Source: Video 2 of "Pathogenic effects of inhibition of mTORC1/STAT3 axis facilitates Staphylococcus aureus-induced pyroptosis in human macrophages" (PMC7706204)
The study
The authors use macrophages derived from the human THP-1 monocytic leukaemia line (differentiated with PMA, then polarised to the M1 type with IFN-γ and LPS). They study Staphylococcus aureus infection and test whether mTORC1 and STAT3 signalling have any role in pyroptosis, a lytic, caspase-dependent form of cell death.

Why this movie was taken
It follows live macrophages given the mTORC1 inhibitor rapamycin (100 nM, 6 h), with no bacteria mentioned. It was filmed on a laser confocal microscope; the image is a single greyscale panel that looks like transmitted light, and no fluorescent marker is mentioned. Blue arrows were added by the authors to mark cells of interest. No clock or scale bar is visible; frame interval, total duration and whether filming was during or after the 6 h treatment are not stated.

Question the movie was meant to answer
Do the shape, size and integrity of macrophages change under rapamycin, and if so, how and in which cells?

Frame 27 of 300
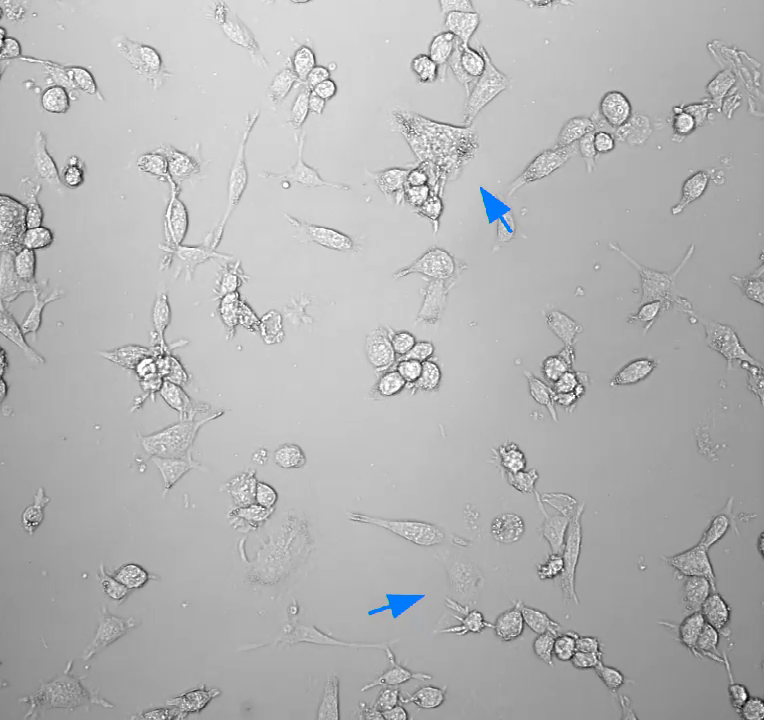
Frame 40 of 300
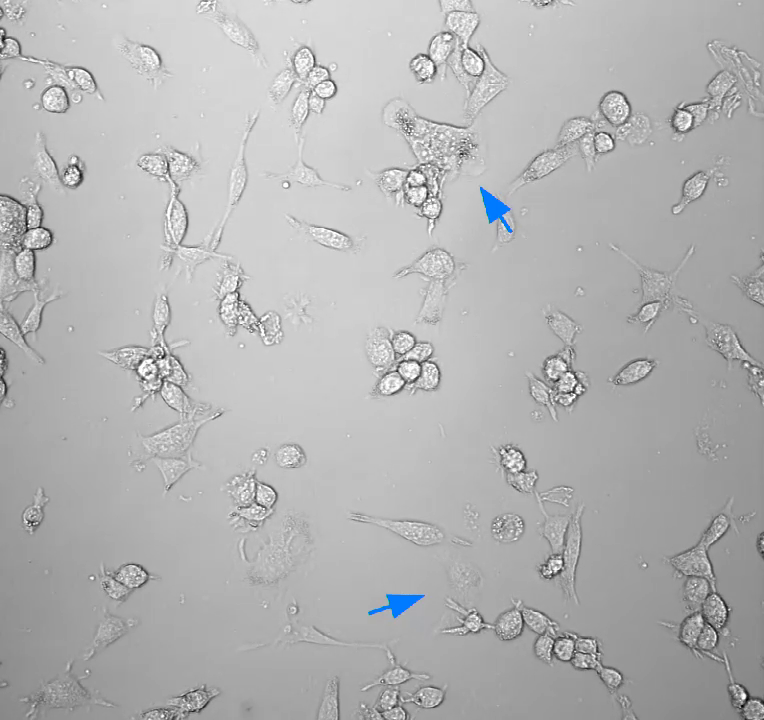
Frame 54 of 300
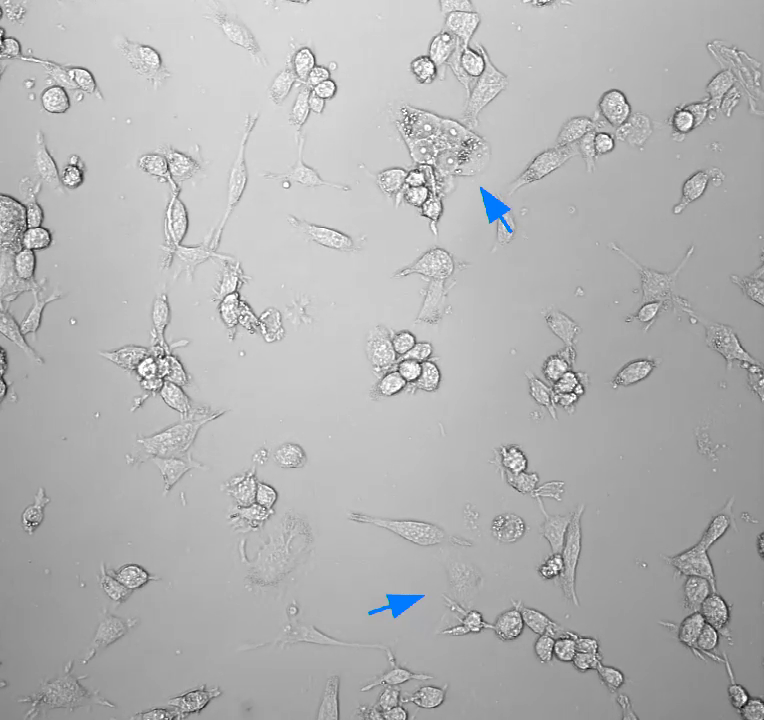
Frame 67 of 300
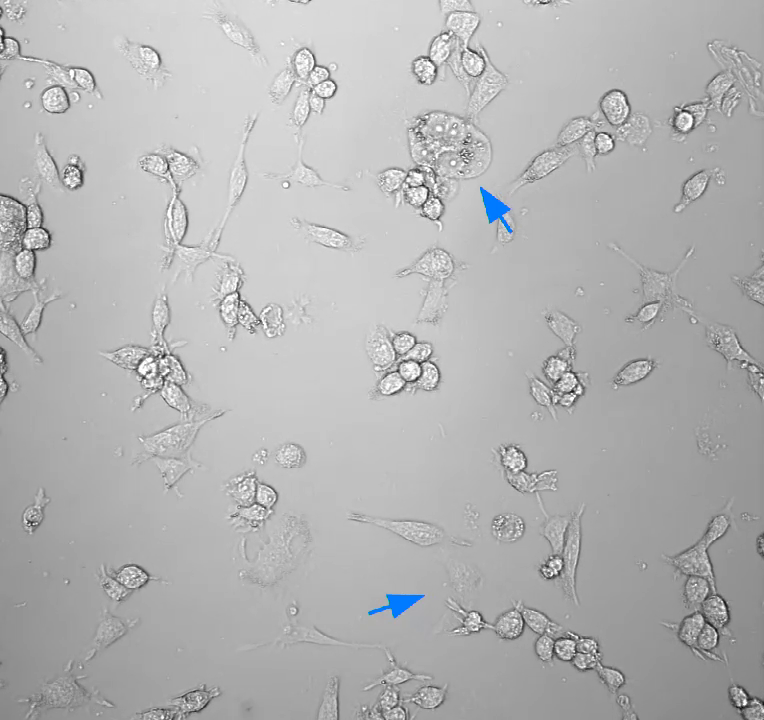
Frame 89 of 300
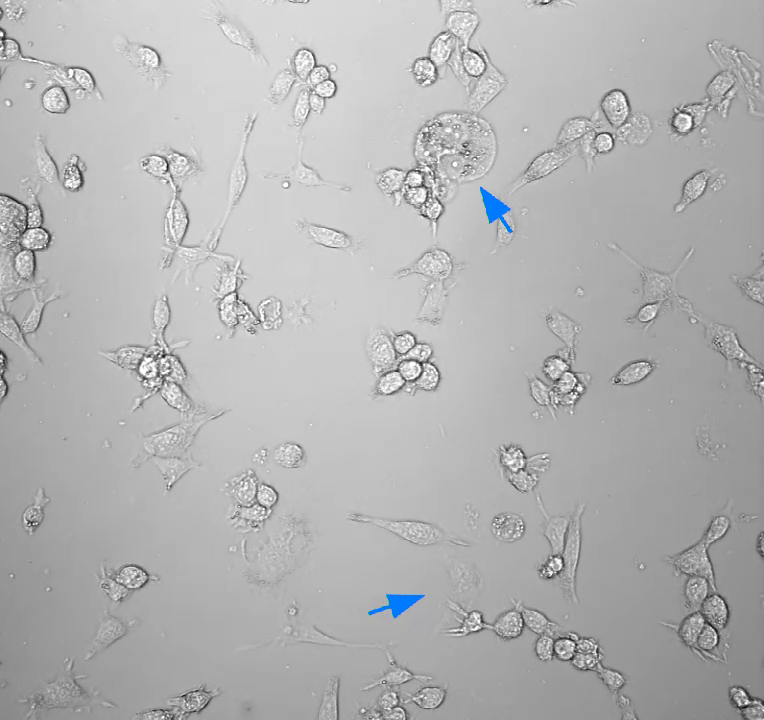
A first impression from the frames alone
Thin fan-shaped body with no visible nucleus crawls persistently across cells and bare substrate. The body folds, spreads and narrows yet keeps a similar area, and covers about six of its own lengths while most macrophages stay in place. On bare substrate it shows a sharp curved outline and no recognisable nucleus or granular cell body. Persistent crawling of a small flat sheet is what motile cytoplasts do in other systems, so it may be an enucleate fragment that still polarises its actin. A fragment shed by a macrophage under these conditions would be unexpected, and rapamycin's role is untested.

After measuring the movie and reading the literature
Thin cell scrap probably drifts, rather than crawls
A single thin fan-shaped scrap with no visible nucleus really does cross the field, but free specks and one debris clump drift in nearly the same direction, so it is more likely cell debris carried by slow liquid flow than a crawling fragment, although its speed does not follow the flow closely enough to settle it.

One thin fan-shaped body with no visible nucleus travels about six of its own lengths through a field of rapamycin-treated THP-1 macrophages. That is really in the pixels: image drift is below 0.6 px, the body is continuous from frame 1, and its area on bare substrate is about 570-660 px2. Only 122 of 300 frames are distinct, so speeds are per distinct image.

The tests that fail my reading come first. If the body simply drifted, its speed should follow that of free particles. It does so poorly: in 12 windows its upward speed is above the particle mean in 7, below in 4 and equal in 1, and in 5 the excess is more than two standard errors. At frames 74-98 it moves fast while particles slow. It also narrows at frames 280-299 without visible cell contact, and on bare ground its broad end stays roughly forward. Stains, a flow-free film and an untreated control cannot be had from these files.

Still, direction points to the medium. Of 253 free-particle tracks, 197 go upward, with a mean of -1.48 rows and -0.59 columns; the fan's mean is about -1.8 and -0.87, within a few degrees. Near the fan, 27 of 35 tracks go upward, and shuffling the images removes the tracks. One debris clump goes up-left, faster upward than the fan in 6 of 7 windows, so objects larger than specks can be carried that fast. A second thin body also goes up, more slowly.

Shape gives moderate support. Most of the way across bare ground the outline is nearly rigid (overlap 0.90-0.92), falling to 0.85 late and to 0.72 when folded beside cells. It stalls beside a granular cell pair while particles move on, and its narrow end faces forward at frames 34-64. Crawling keratocyte fragments can keep their shape too, so rigidity is not decisive.

The best account, at about 0.70, is a scrap of cell remains carried by slow flow and snagging on cells. Its being dead, its source and the cause of the flow are untested. A fragment that crawls, alone or helped by flow, keeps about 0.18. Similar thin bodies shift in 1 of 4 other movies, one without rapamycin (by eye). The paper, in the passages and figures opened, does not mention the body. Nothing new about motility is established.

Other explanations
1. Enucleate motile fragment: about 0.18. For: no visible nucleus; on bare substrate the broad end stays roughly forward (about 35 degrees off the path); faster than the particle mean in 5 of 12 windows by over 2 standard errors; moves while particles slow (frames 74-123); narrows without visible contact at frames 280-299; crawling keratocyte fragments also keep their shape. Against: direction matches the flow; narrow end forward at frames 34-64; outline nearly rigid for most of the bare phase with no sustained edge protrusion seen; stall beside cells. Flow and weak crawling together are not separable. 2. Whole small thin cell with hidden nucleus: about 0.08. For: a nucleus can be invisible without a stain. Against: no raised body. 3. Foreign organism or other contaminant: about 0.04; no organelles seen, no specific test. 4. Stage drift, repeated frames or compression as the cause of travel: excluded.

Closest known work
Nearest opened: PMC5206284, on keratocyte lamellipodial fragments that stay round or crawl as a crescent without a nucleus. Same: thin, nucleus-free, stable shape. Differs: staurosporine-made, actin imaged. PMC13419584 (opened, a check, preprint): neutrophil cytoplasts migrate in lung capillaries; nuclear dye used, in vivo, high shape plasticity. Not opened, abstracts only: PMC4552846 (cut anucleate leukocyte fragments bleb), PMC12341899 (locomotion of enucleated cells), PMC10987646 and PMC9754625 (membrane rupture in lytic death). Left as new: nothing established; only an untested possibility that a THP-1 macrophage fragment crawls.

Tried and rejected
Pair-displacement histogram: peak at zero shift in 3 of 4 windows because stationary specks dominate; linked tracks used instead. Third trail at lower left: a drifting debris clump, then used as a flow control. Folded sheet at upper right: does not travel. Outline overlap for the second body and four fan frames: masks failed. Background drift in Stattic movies: 21 and 287 tracks at other sampling and thresholds, not comparable. Window-by-window speed match of fan with particles or debris: weak, counted against my reading. Axis-travel correlation 0.33, with one axis-sign outlier: not informative.

